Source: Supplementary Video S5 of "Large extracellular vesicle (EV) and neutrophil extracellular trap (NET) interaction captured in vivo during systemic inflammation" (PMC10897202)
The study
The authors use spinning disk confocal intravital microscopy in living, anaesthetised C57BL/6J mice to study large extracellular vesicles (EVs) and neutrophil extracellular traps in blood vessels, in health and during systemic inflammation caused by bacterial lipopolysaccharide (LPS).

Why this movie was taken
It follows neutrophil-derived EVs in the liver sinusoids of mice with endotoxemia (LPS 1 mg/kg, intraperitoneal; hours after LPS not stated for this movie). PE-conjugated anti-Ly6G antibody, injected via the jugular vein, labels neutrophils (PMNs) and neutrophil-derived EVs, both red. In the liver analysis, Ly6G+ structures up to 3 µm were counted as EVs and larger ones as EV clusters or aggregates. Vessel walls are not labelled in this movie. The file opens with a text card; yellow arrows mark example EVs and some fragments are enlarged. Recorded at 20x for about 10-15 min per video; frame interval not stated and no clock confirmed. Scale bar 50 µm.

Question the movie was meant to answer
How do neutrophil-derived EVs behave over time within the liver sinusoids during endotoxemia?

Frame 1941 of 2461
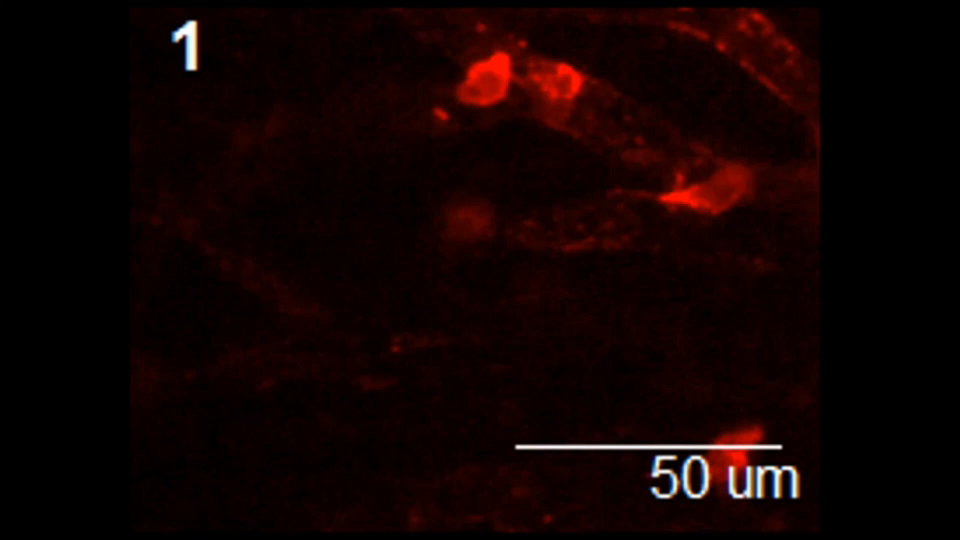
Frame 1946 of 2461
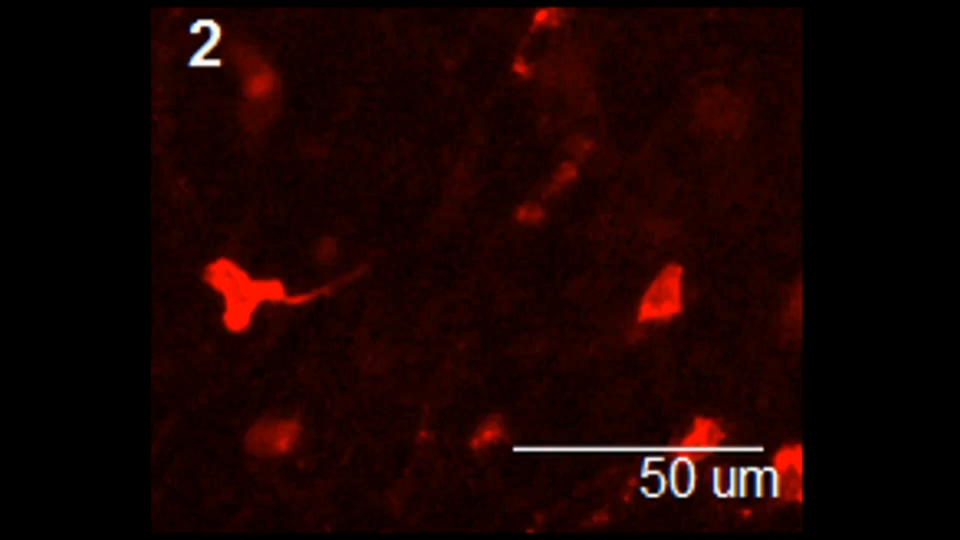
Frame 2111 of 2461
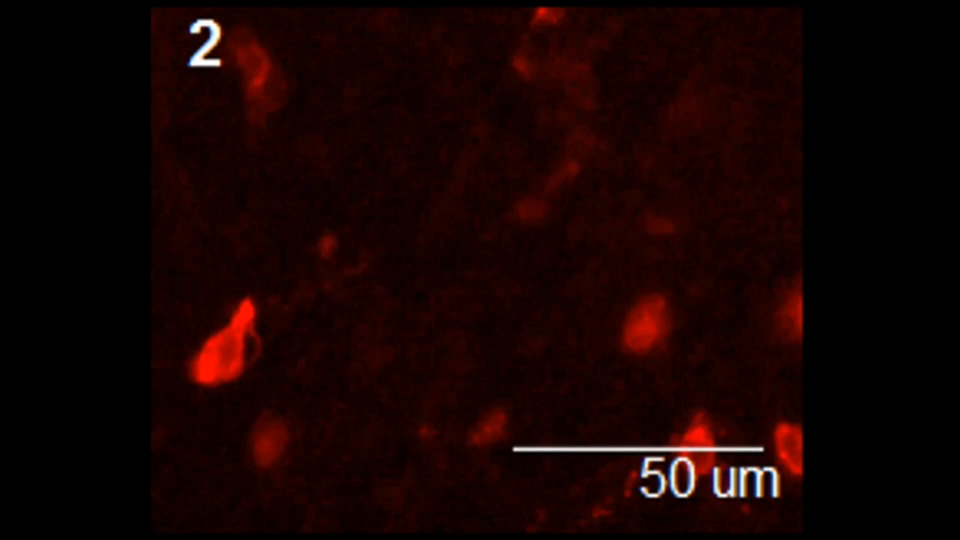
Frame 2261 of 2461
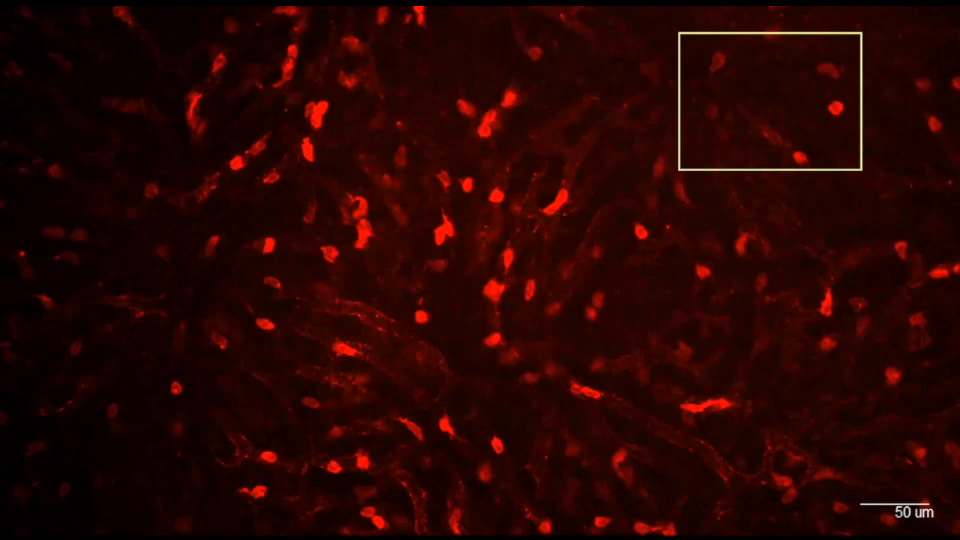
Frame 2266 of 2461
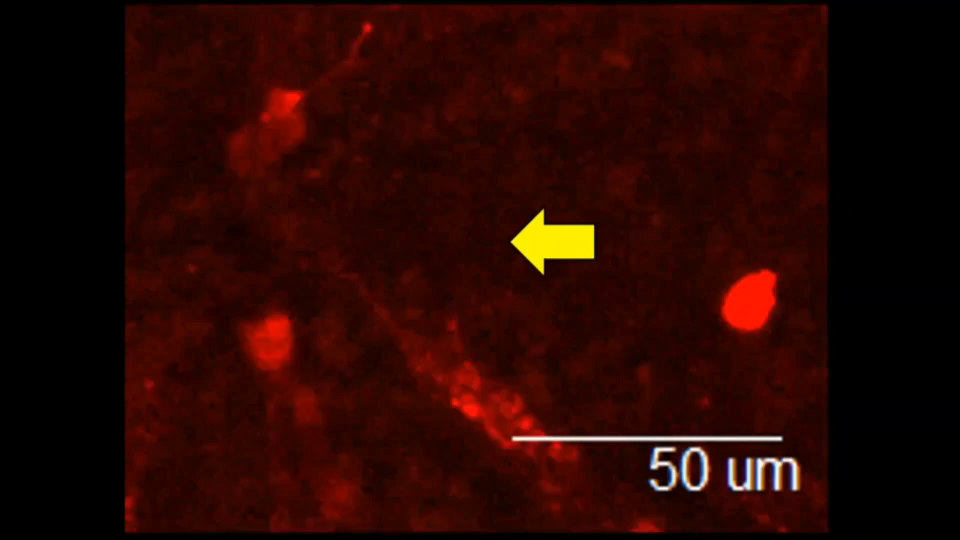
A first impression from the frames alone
A neutrophil crawls away from a strand anchored at its far tip, and the strand's abrupt loss leaves faint Ly6G-positive beads. The strand's far tip keeps its place (1946, 1969, 2039) while the lobed body reshapes and moves about 11 µm the other way, so the strand looks like an anchored tether rather than a free protrusion. It then collapses (about 2086-2091), and faint dots remain along the old path and near the old tip at 2109, while nearby bodies do not dim at that moment. Inference: tether rupture deposits membrane on the lining, which would be a mechanical source of neutrophil EVs from a crawling cell. This is the movie's best candidate for EV formation, although no fragment is seen moving off.

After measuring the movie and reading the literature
Snapped neutrophil tail leaves specks behind
In an inflamed mouse liver, one white blood cell crawls off while its long thin tail stays fixed at the far end; the tail then gives way within one stored time step and leaves faint membrane at the fixed end, and a loop that may be the rest of the tail appears on the cell.

What cannot be settled comes first. This is one cell in one focal plane with no vessel label and no clock. The tail already covered its path when the clip opens, so residue cannot be told with certainty from older material beneath it. And the most unusual feature, a loop, did not recur in 3 other cells.

A neutrophil in an endotoxemic liver sinusoid pulls away from its own tail. The tail's far end keeps its place in 34 of 34 samples, and from the first wide-field frame, while the body travels 11.8 um away. The first reader's anchored strand is correct.

Between stored frames 2086 and 2091 the tail gives way. Net signal near its root falls from 61 to 13 while neighbouring bodies hold their brightness. A faint remnant stays, keeping about half its signal at the old node and tip and about a fifth near the cell. Root, node and tip exceed all shifted control paths; the middle does not. Some distal dimming had begun one sample earlier. The remnant is not a video ghost, because bright moving vesicles leave none.

In the same sample a thin loop appears on the cell's flank from the tail's root, which the first reader missed. Its arc is 12.0 um against 14.7 um from root to node; its signal gain is roughly 60% of the strand-box loss, a crude figure because the cell moved. I infer that the inner tail recoiled or was swept onto the cell. If so, much of the tail returned to the cell, and deposition is the smaller part.

I then followed other tail breaks. In Video S4, 3 of 3 arrowed endotoxemic neutrophils leave stationary pieces when their tails break; 0 of 3 show a flank loop. The authors selected those cells, so this shows that the event recurs, not how often.

The deposition is therefore already in the source paper as a class: Video S4 arrows it, and the text describes EV secretion by crawling polarised neutrophils and cites detached uropods and migrasomes. The figures I viewed (2 to 5 and S6) show dots, counts and areas, not the break. Trails from detached uropods, and tether breakage and slings in rolling neutrophils, are established. What is left as new is a single loop in a single crawling cell. Cause, adhesion molecule and vesicle closure are untested. A fast z-stack with an endothelial label would decide. I rate it a good example of a known process.

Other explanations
1. The tail detached whole and recoiled; residue is older Ly6G+ material beneath it. For: the tail covered this path from the clip's start, so pre-existing dots cannot be tested; dotted deposits are common in these livers. Against: residue is brightest at the tail's own node and tip. About 15%.
2. The strand left focus. For: one plane, residue is a dim copy of the strand. Against: neighbours do not dim and the loop appears in the same sample. About 5% as the whole story; may explain some distal dimming.
3. Compression or splice artefact. Against: smooth motion, event also in the separately scaled wide-field segment, no ghosts behind moving EVs. <2%.
4. The loop is an unrelated ruffle or body edge. For: saturated body, one plane, no loop in 3 of 3 S4 cells, arc 12.0 vs 14.7 um. Against: same sample and same root. About 40%; it does not affect the tail breakage.
5. A shear-pulled tether of a rolling cell (sling / ENDS) rather than a crawling tail. For: passing EVs travel down-left, so the tail appears to lie upstream; length about 22 um is within the published 2-30 um. Against: lobed slow cell, thick proximal tail, no jump at the break. The true frame interval is unknown, so a brief jump could be missed. About 20%, overlapping with the main explanation.

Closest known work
NEAREST: PMC10897202 (source, opened): tail breakage into stationary pieces, arrowed as EV release in Video S4, same organ and model. Left as new: only this unmarked S5 cell and its flank loop.
PMC7806483 (opened): elongated uropods of migrating neutrophils detach and form EVs (trails), integrin-dependent. Same mechanism, imaged in vitro; cites Hyun 2012 and Lim 2015, which I did not open.
PMC8230032 (opened): tethers break at the anchor or along their length, leaving ENDS; freed tethers that do not retract quickly become slings. Same two outcomes, in rolling cells.
PMC4928115 (opened): tether-to-sling transition, about 15% of breaks give slings, cell jumps. Differs: rolling at 10 dyn/cm2 in a flow chamber, sling ahead of the cell.
PMC10431918 (opened): CD31 and uropod detachment; the passage returned shows elongated uropods in vitro.
PMC11031483 (opened): same group, putative neutrophil microparticles in cremaster; release stated, not shown.
PMC10718147, PMC11081009 (abstract openings only): migrasomes and retraction fibres.

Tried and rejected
Focus loss: neighbours keep brightness. Drift: <=0.3 px. Compression ghost: moving EVs leave none. Splice: event also in the wide-field segment. Jump at breakage: none at the stored sampling. Loop as a regular product of tail breaks: 0 of 3 S4 cells. Pre-existing dots: not testable, tail already over its path. Straight-axis kymograph missed the bent strand; traced path used instead.

